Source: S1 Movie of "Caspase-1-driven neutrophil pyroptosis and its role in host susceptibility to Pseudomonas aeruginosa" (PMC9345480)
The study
The authors infect mouse and human neutrophils with different bacteria, including several Pseudomonas aeruginosa strains and their toxin mutants, and ask whether and how the neutrophils die, and what becomes of their DNA.

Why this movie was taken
It is one of a pair comparing two strains. Here, neutrophils purified from the bone marrow of ASC-Citrine mice are infected in culture with PP34, a strain that naturally makes the phospholipase toxin ExoU, at 2 bacteria per cell; the companion movie uses a PP34 mutant with inactive ExoU. Blue is Hoechst (DNA); green is WGA (plasma membrane); red is propidium iodide, a DNA dye that enters only cells with a permeabilized membrane; yellow is ASC-Citrine, an inflammasome adaptor protein that gathers into a speck when an inflammasome assembles. Single panel, fluorescence time lapse, 37 frames from 0 to 540 min (clock printed; about 15 min apart if evenly spaced). No scale bar is visible in the frames supplied. Bacteria have no listed label.

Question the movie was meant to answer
What happens to the DNA, plasma membrane and ASC signal of these neutrophils during 9 h with PP34, and where is the DNA relative to the plasma membrane?

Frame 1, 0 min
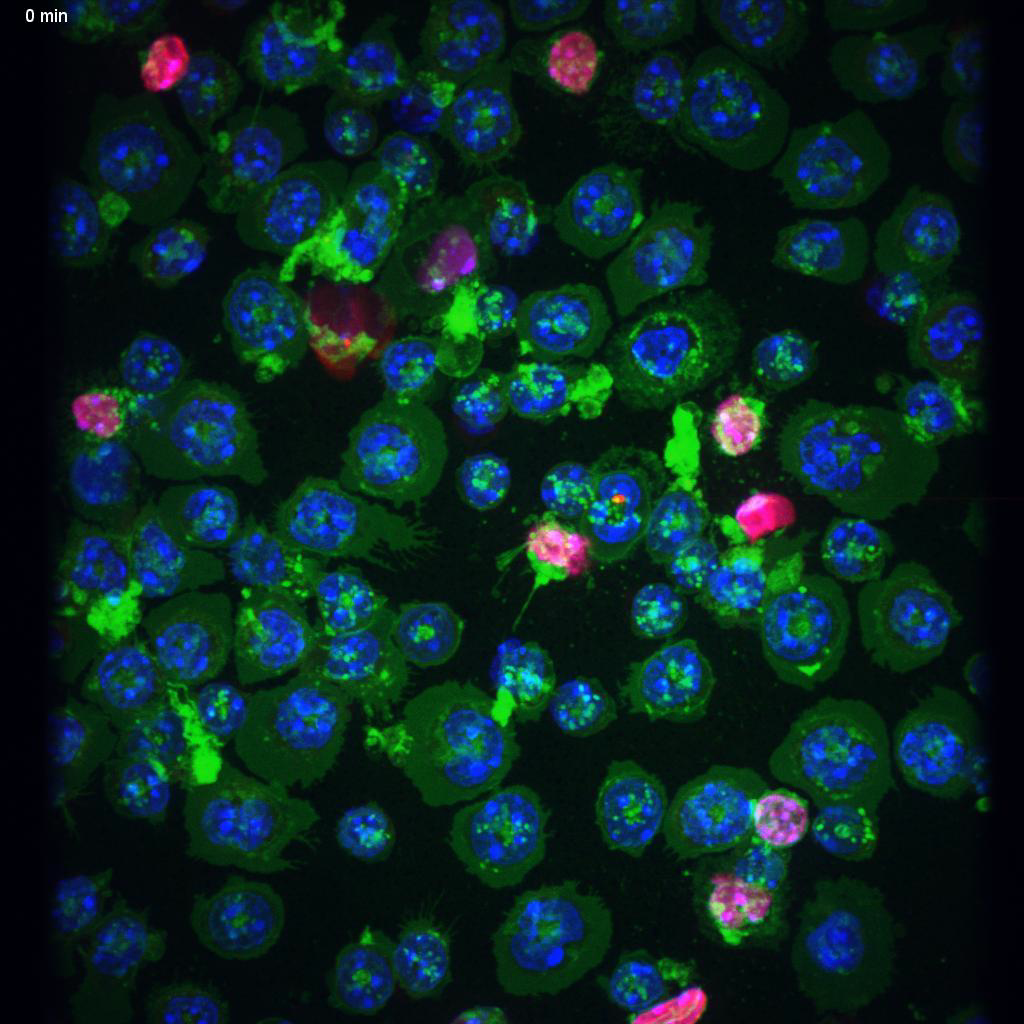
These are mouse bone-marrow neutrophils, short-lived killers whose ring-shaped or lobed nuclei hold condensed chromatin inside a nuclear envelope and an intact plasma membrane. Other work shows that P. aeruginosa injects ExoU through its type III secretion needle, and that host ubiquitin activates this phospholipase, which then breaks down membrane lipids (PMC4111512). Needle proteins and flagellin can also trigger the NLRC4 inflammasome, for which ASC may gather into a speck. The experiment asks which route these cells take, and whether their chromatin loosens, stays inside the cell or escapes as an extracellular trap.

At the start, most neutrophils are alive and intact: they exclude propidium iodide, and their Hoechst-stained nuclei are compact, with bright heterochromatin spots and often a ring or lobed form. Many have spread on the substrate with thin, fringed edges, while others remain small and round. WGA outlines them and also marks puncta beside or over the nucleus, probably Golgi, endosomes or granules. About ten cells already take up propidium iodide, likely damaged during purification or very early in infection, and WGA-rich clumps are probably membrane debris. In one of these dead cells the DNA is already a dim, broad haze that reaches past its WGA-rich remnant, so loosened DNA exists before most cells are harmed. ASC-Citrine shows no widespread specks; one compact spot inside a central ring-shaped nucleus is nearer in signal to propidium iodide than to ASC.

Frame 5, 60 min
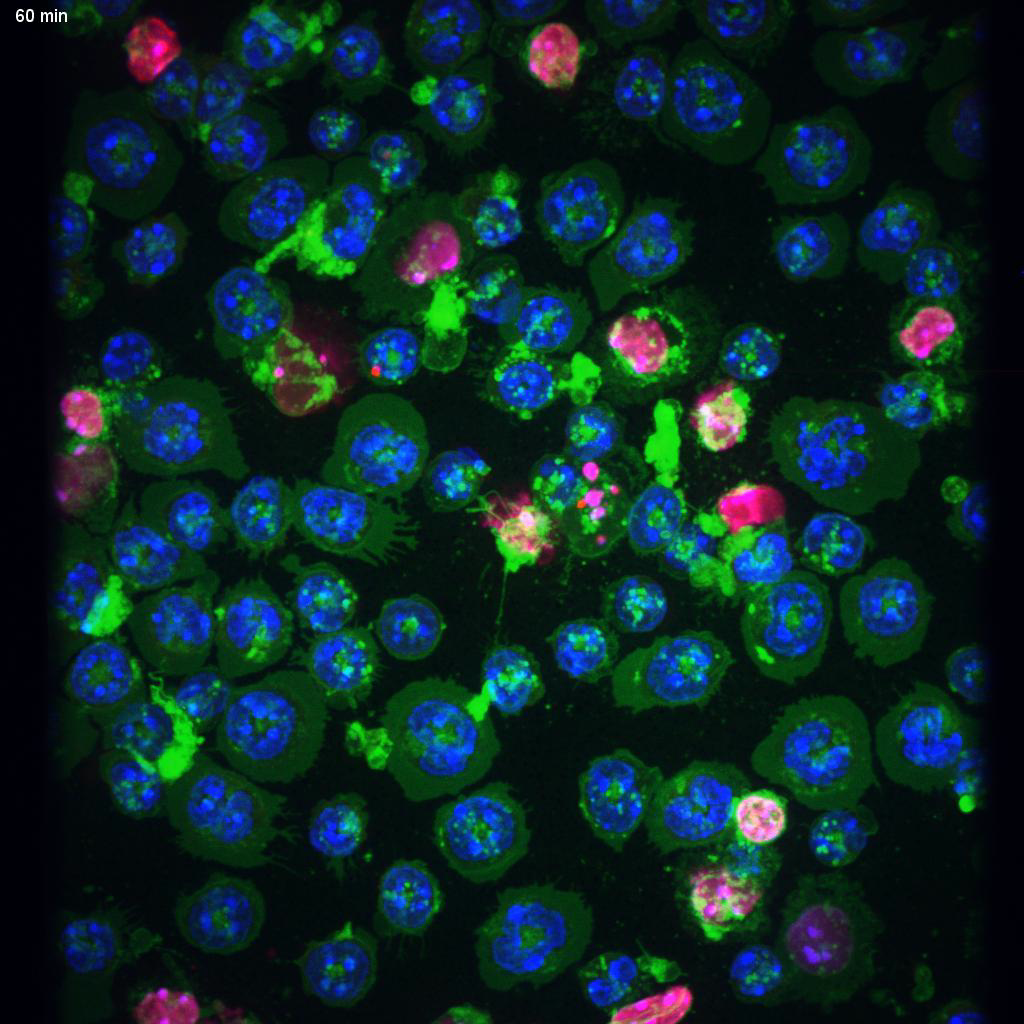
Most neutrophils still keep their plasma membranes sealed, but a minority now lose that barrier one by one. About half a dozen have become propidium iodide-positive: the neutrophil with WGA-rich perinuclear vesicles lets the dye in by 15 min, while a spread cell below fills only gradually and is still faint at 60 min. Staggered entry could reflect uneven delivery of ExoU, though purification damage or spontaneous death could also explain it. These freshly stained nuclei remain largely compact inside WGA-marked cell outlines, so dye entry comes before any large loss of chromatin packing.

DNA loosens in cells that died earlier. A central cell already stained at 0 min frays: its stained area grows by about a third by 45 min, and by 60 min ragged DNA fringes project past its WGA-rich body. The dead cell with a hazy nucleus keeps a few bright foci inside a dim cloud only partly covered by WGA.

One central neutrophil dies differently: its nucleus breaks into several dense, propidium iodide-positive globules between 45 and 60 min, resembling apoptotic fragmentation. The compact spot noted in it at 0 min looks unlike ASC, because it often carries DNA-dye signal; it may be ingested or extruded chromatin. A second such spot appears in another neutrophil by 60 min. There is still no widespread speck formation.

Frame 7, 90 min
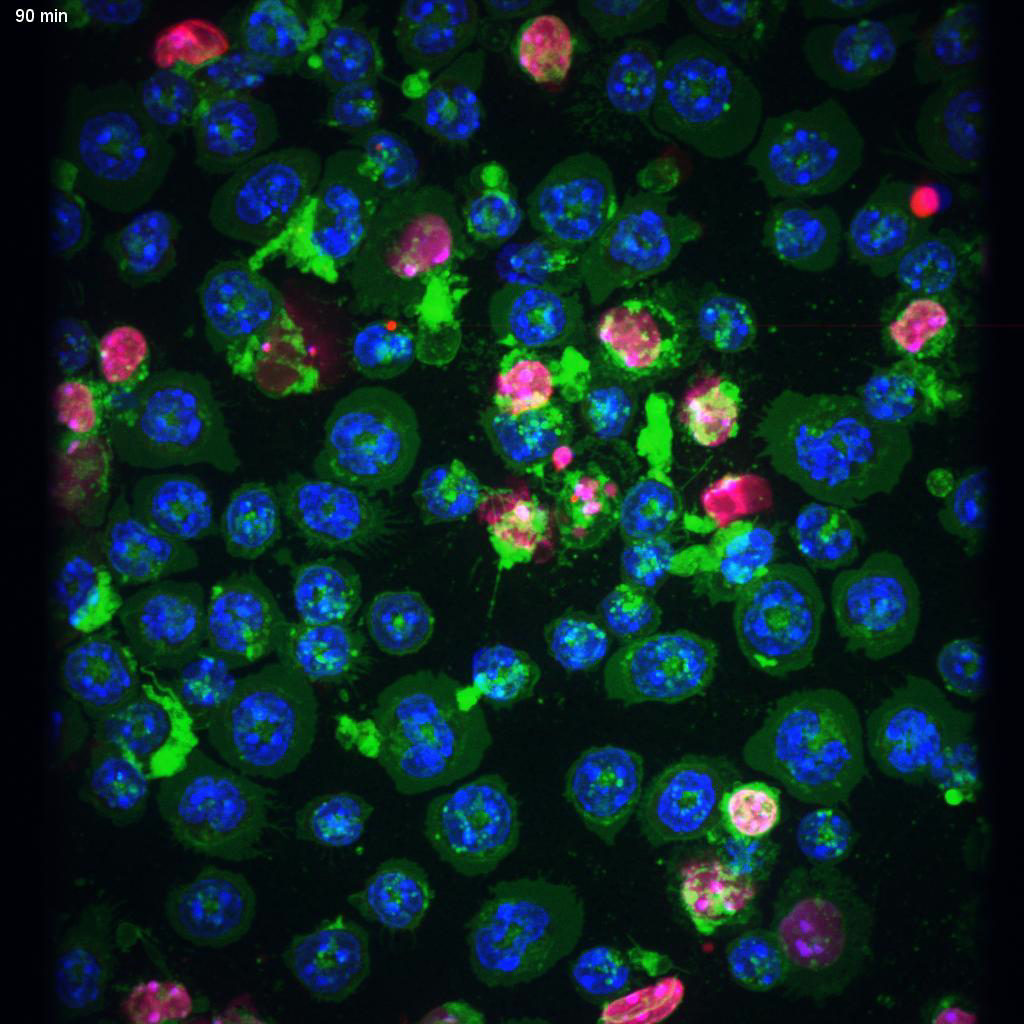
Two more neutrophils lose their membrane barrier while most stay sealed, so killing remains asynchronous. In the central cluster, a vesicle-rich cell that excluded propidium iodide at 60 min is faintly stained at 75 min and strongly at 90 min. Its nucleus stays rounded and compact, so the leak comes before any DNA release. A cell near the left edge is already stained by 75 min. ExoU breaking down membrane phospholipids could explain these leaks, but the movie does not show the toxin acting. The rounded propidium iodide-positive body that appears at 90 min probably drifted in already dead.

Below it, the cell stained since 0 min keeps unravelling, with fine DNA fringes around its WGA-rich body. Of the neighbouring apoptotic-looking cell's dense DNA globules, one now lies apart from the rest; perhaps a neighbour dragged it as it moved. That is fragmentation, not a spreading trap.

The second compact spot, in the small neutrophil where it appeared by 60 min, has shifted to that cell's edge, yet the nucleus still excludes propidium iodide. It shows propidium iodide-like signal with little of the ASC colour, so it may be a swallowed fragment of dead cell or bacterium. Nothing yet suggests widespread inflammasome assembly.

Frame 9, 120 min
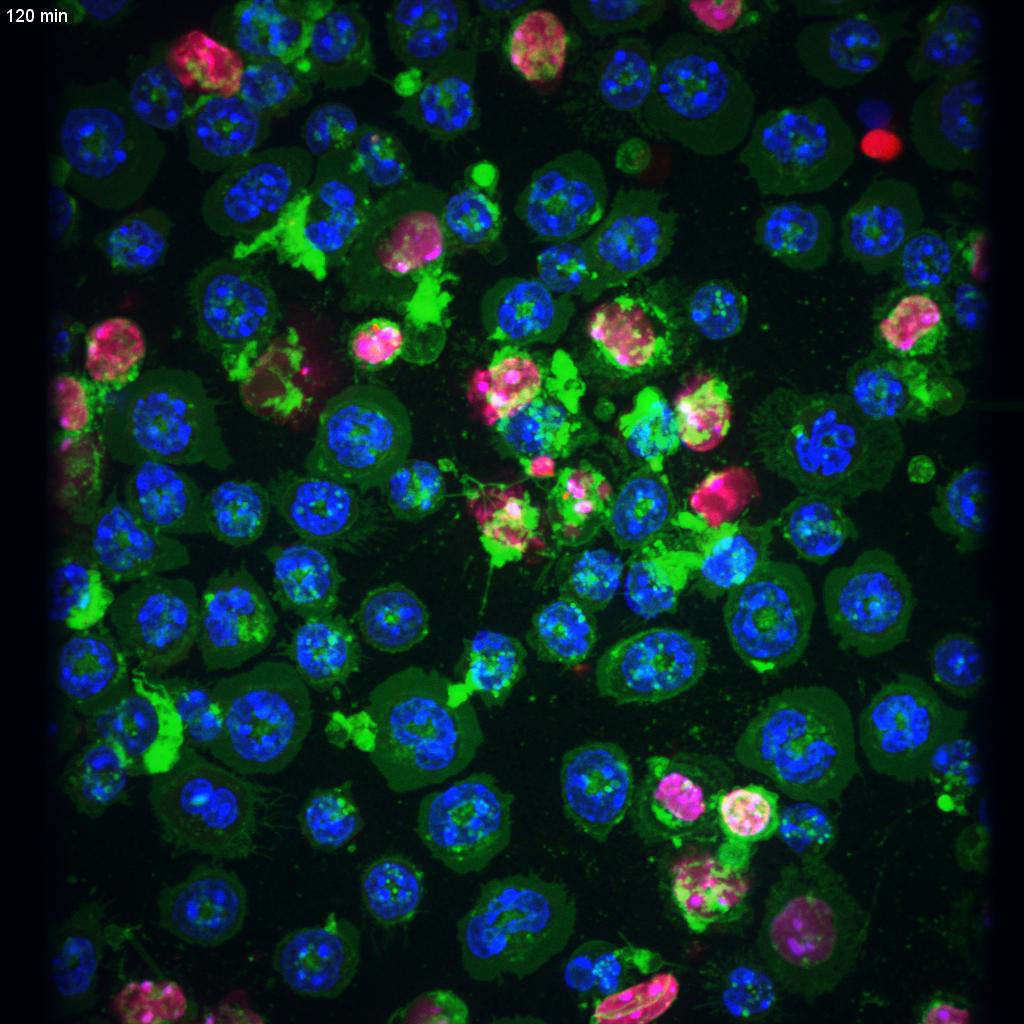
Released DNA begins to spread from a cell that has just lysed. In the central cluster, the vesicle-rich neutrophil that filled with propidium iodide at 90 min keeps its nucleus rounded then, but by 105 min a lobe of stained DNA with a bright focus bulges past its WGA-marked rim, and by 120 min a haze surrounds it. The nuclear envelope and plasma membrane have probably both opened there, as in an extracellular trap, although this one stays local.

Killing remains asynchronous: about four more neutrophils lose their barrier, two of them at the edge of the field. The small one carrying the second compact spot stains strongly by 105 min. The spot preceded lysis, but its signal resembles propidium iodide more than ASC, so the order says little about an inflammasome. In the lower group, a spread cell with a ring nucleus still excludes the dye at 105 min, but by 120 min its nucleus is stained and shrunken inside a persisting WGA outline. Chromatin thus first collapses around lysis in this cell.

Three other neutrophils change their nuclei before letting the dye in: one tightens into sharply defined lobes, another into two smooth lobes and a third into rounded globules. This could be early injury or apoptosis. Unstained neighbours still function: one crawls to a WGA-rich clump and deforms it, perhaps beginning to engulf it.

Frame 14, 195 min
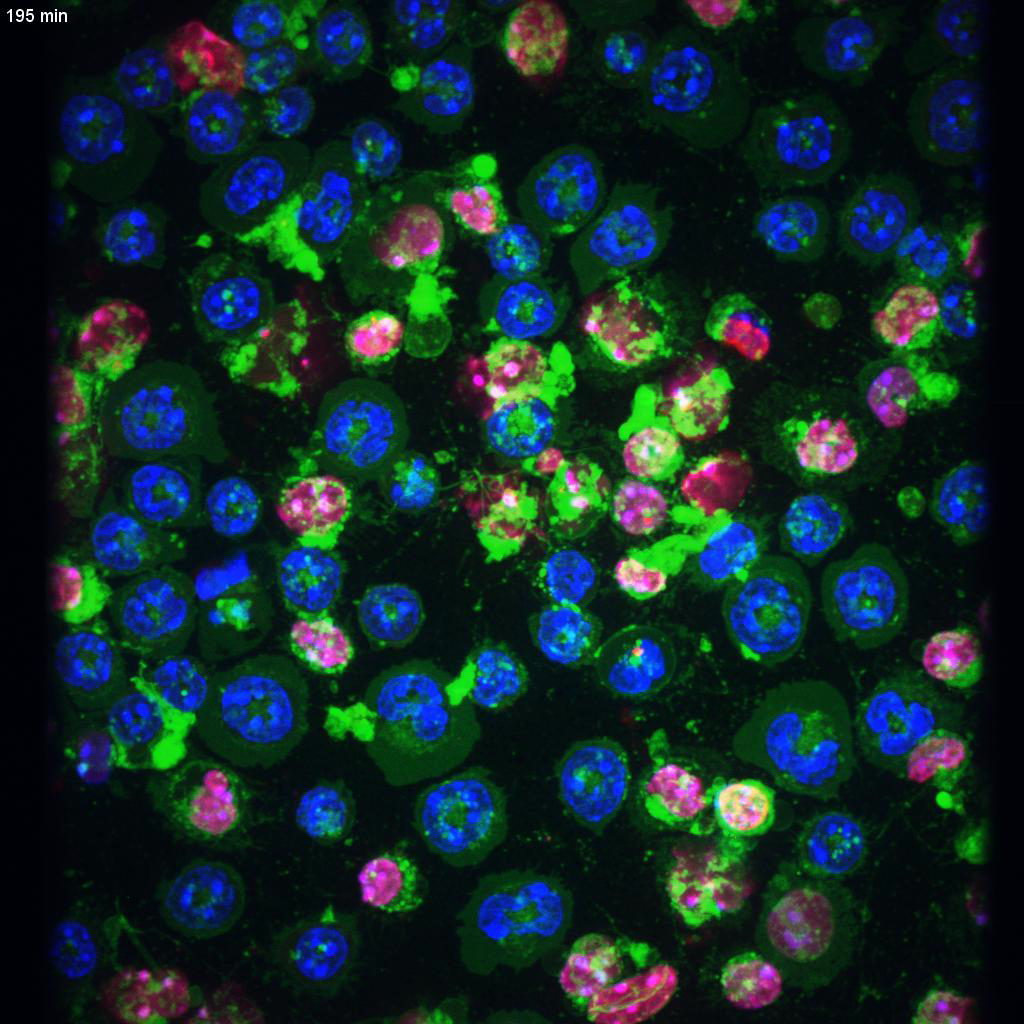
Killing now speeds up: roughly fifteen neutrophils lose their membrane barrier in 75 min, against about four in the preceding half hour, still one at a time. Accumulating ExoU damage as bacteria multiply or reach more cells is a likely reason, although the toxin is not labelled and bacteria cannot be identified. The three neutrophils whose nuclei had tightened into lobes or globules all take up propidium iodide by 135–150 min, so that change was an early stage of dying in these cells.

Freshly lysed nuclei stay compact: the spread cell with sharp lobes keeps a pale, flattened WGA outline around a shrunken, rounded nucleus. Cells killed earlier go the other way. The central neutrophil lysed at 90 min now has a DNA cloud reaching about one nuclear diameter from its centre, with bright foci lying outside the WGA-rich body. The vesicle-rich cell stained since 15 min covers about 1.7 times its first stained area and is paler. A dead neighbour has a similar halo. This looks like chromatin decondensing and leaving the cell, a local form of trap release.

One spread, propidium iodide-negative neutrophil gains a compact spot by 165–180 min and its nucleus condenses. The spot carries both DNA dyes, so swallowed debris is likelier than an ASC speck. Specks remain rare, giving little support for inflammasome assembly as the main route.

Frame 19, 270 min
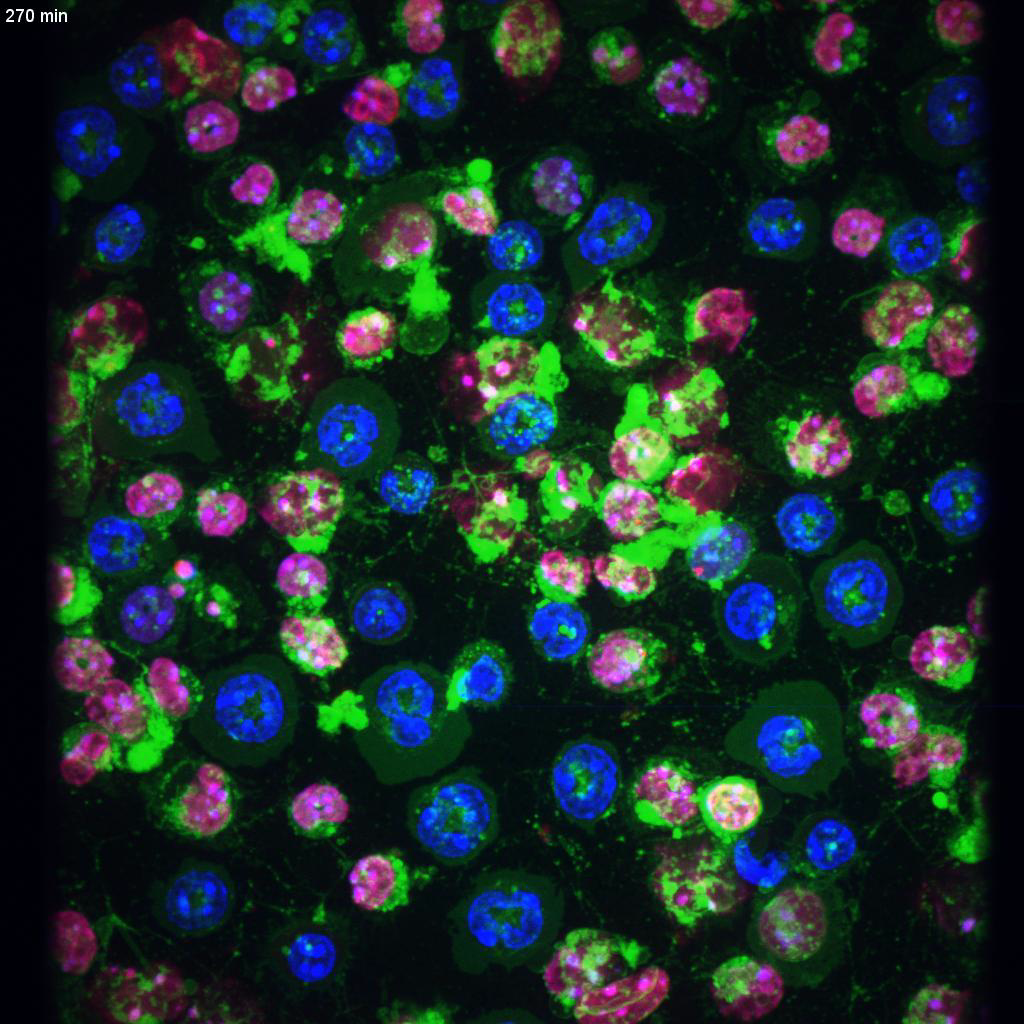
Lysis now sweeps through the population: nearly thirty more neutrophils lose their membrane barrier in 75 min, scattered across the field, while many well-spread cells still exclude propidium iodide. Cumulative ExoU damage fits this pace, though dying neighbours or culture stress could add to it. Several nuclei fill gradually, passing from faint to strong staining over 15–30 min, as expected if the membrane becomes leaky before it falls apart.

In several spread cells, lysis shrinks the nucleus and the smooth cytoplasmic veil fades, probably through collapse and loss of soluble contents. WGA puncta remain around compact DNA. Earlier-killed cells in the central cluster now show the later stage: their DNA has become dim, broad clouds that hold a few bright foci and run past the WGA-rich remnants into the space between cells. Open chromatin seems to disperse while heterochromatin stays dense. The clouds stay close to their own cells instead of forming long webs.

The neutrophil with the compact spot at 180 min begins to stain by 210 min, but that spot carries DNA dye, and most dying cells show none, so an ASC speck before lysis is not supported. Elsewhere, rounded DNA globules exclude propidium iodide at 225 min and stain by 255 min, resembling apoptosis followed by secondary leakage.

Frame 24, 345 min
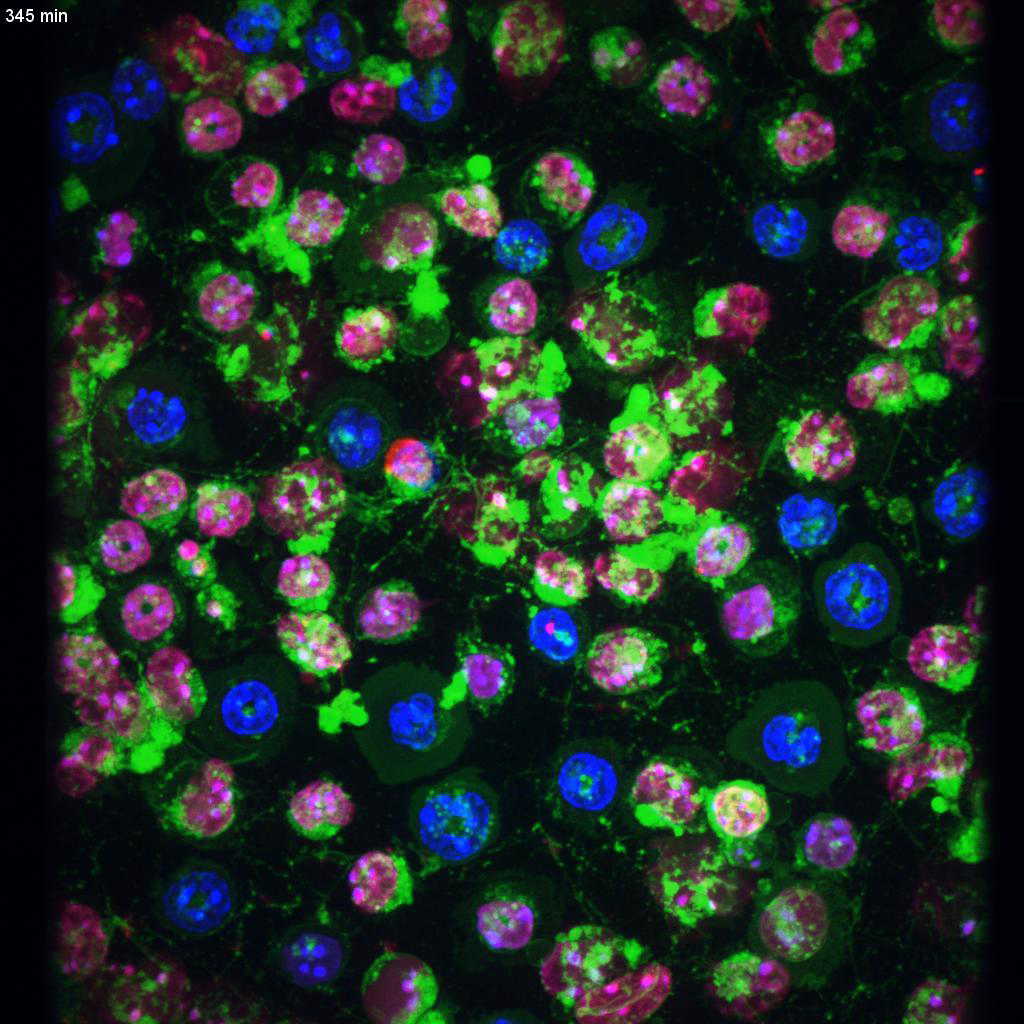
Killing continues cell by cell: roughly a dozen more neutrophils lose their membrane barrier in 75 min, about half the previous number. With fewer intact neutrophils left to kill, this need not mean that the attack is weakening.

Condensation still often precedes or accompanies lysis. A spread neutrophil in the lower part of the group keeps its large ring nucleus at 300 min, but by 330 min the nucleus is propidium iodide-positive and much smaller, within a faint WGA outline. Several unstained spread cells now have tighter, lobed nuclei, probably early injury. In one central survivor, however, the nucleus contracts by 300–315 min, then rounds and widens while excluding the dye, so contraction does not lead straight to lysis.

Many recently stained nuclei are still confined, but in the central cluster the early-killed cells' DNA has spread into overlapping dim clouds that reach well beyond their WGA puncta, each with a few surviving bright foci. The WGA-positive threads between cells carry no clear DNA signal, suggesting membrane fibres rather than DNA strands, so the released DNA here is diffuse. The dead cell with offset dyes probably moved between exposures. A few compact spots appear in survivors, but none is clearly ASC.

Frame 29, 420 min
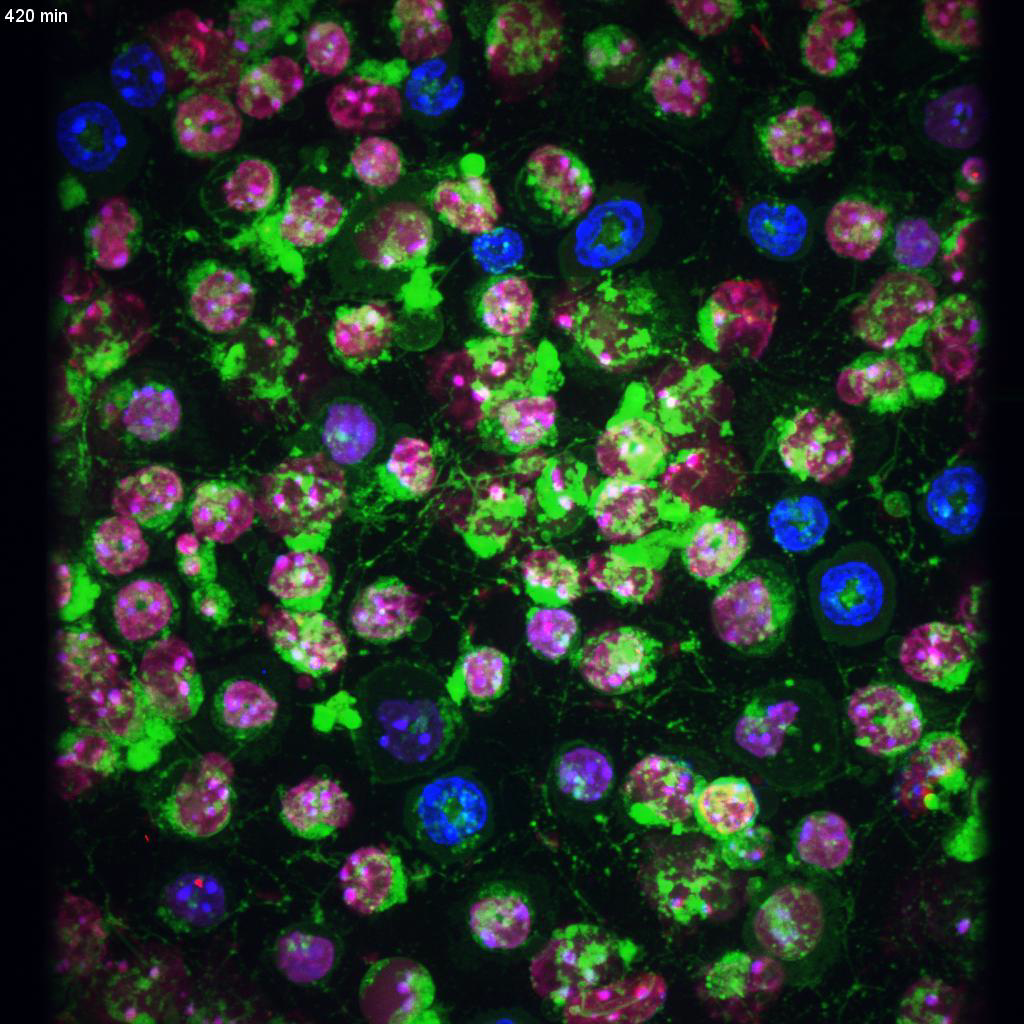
Lysis keeps its earlier pace among fewer survivors: about a dozen more neutrophils become propidium iodide-positive, leaving roughly ten clearly unstained. Several of those keep broad ring nuclei, so these cells still resist or have received less toxin.

Two spread neutrophils below the central cluster show the sequence. In one, the nuclear lobes separate by 375 min, staining then begins at 390–405 min, and the lobes collapse into a compact, irregular mass. In the other, the nucleus contracts, then by 390–405 min widens and dims around a few dense foci, staining faintly by 420 min. Its chromatin seems to loosen partly, yet stays within the persisting WGA outline while the smooth cytoplasmic veil fades, probably as soluble contents leak out.

Older corpses have gone further. In the central cluster and along the lower edge, their DNA forms broad, dim clouds dotted with bright foci and extending past the WGA remnants. Recently lysed cells and long-dead ones therefore show two stages: DNA held near the nucleus, then DNA dispersed outside the cell body.

A small neutrophil with a compact spot over its nucleus stains by 375 min. The spot is probably swallowed DNA; most newly lysed cells show no clear speck, so widespread inflammasome assembly still lacks support.

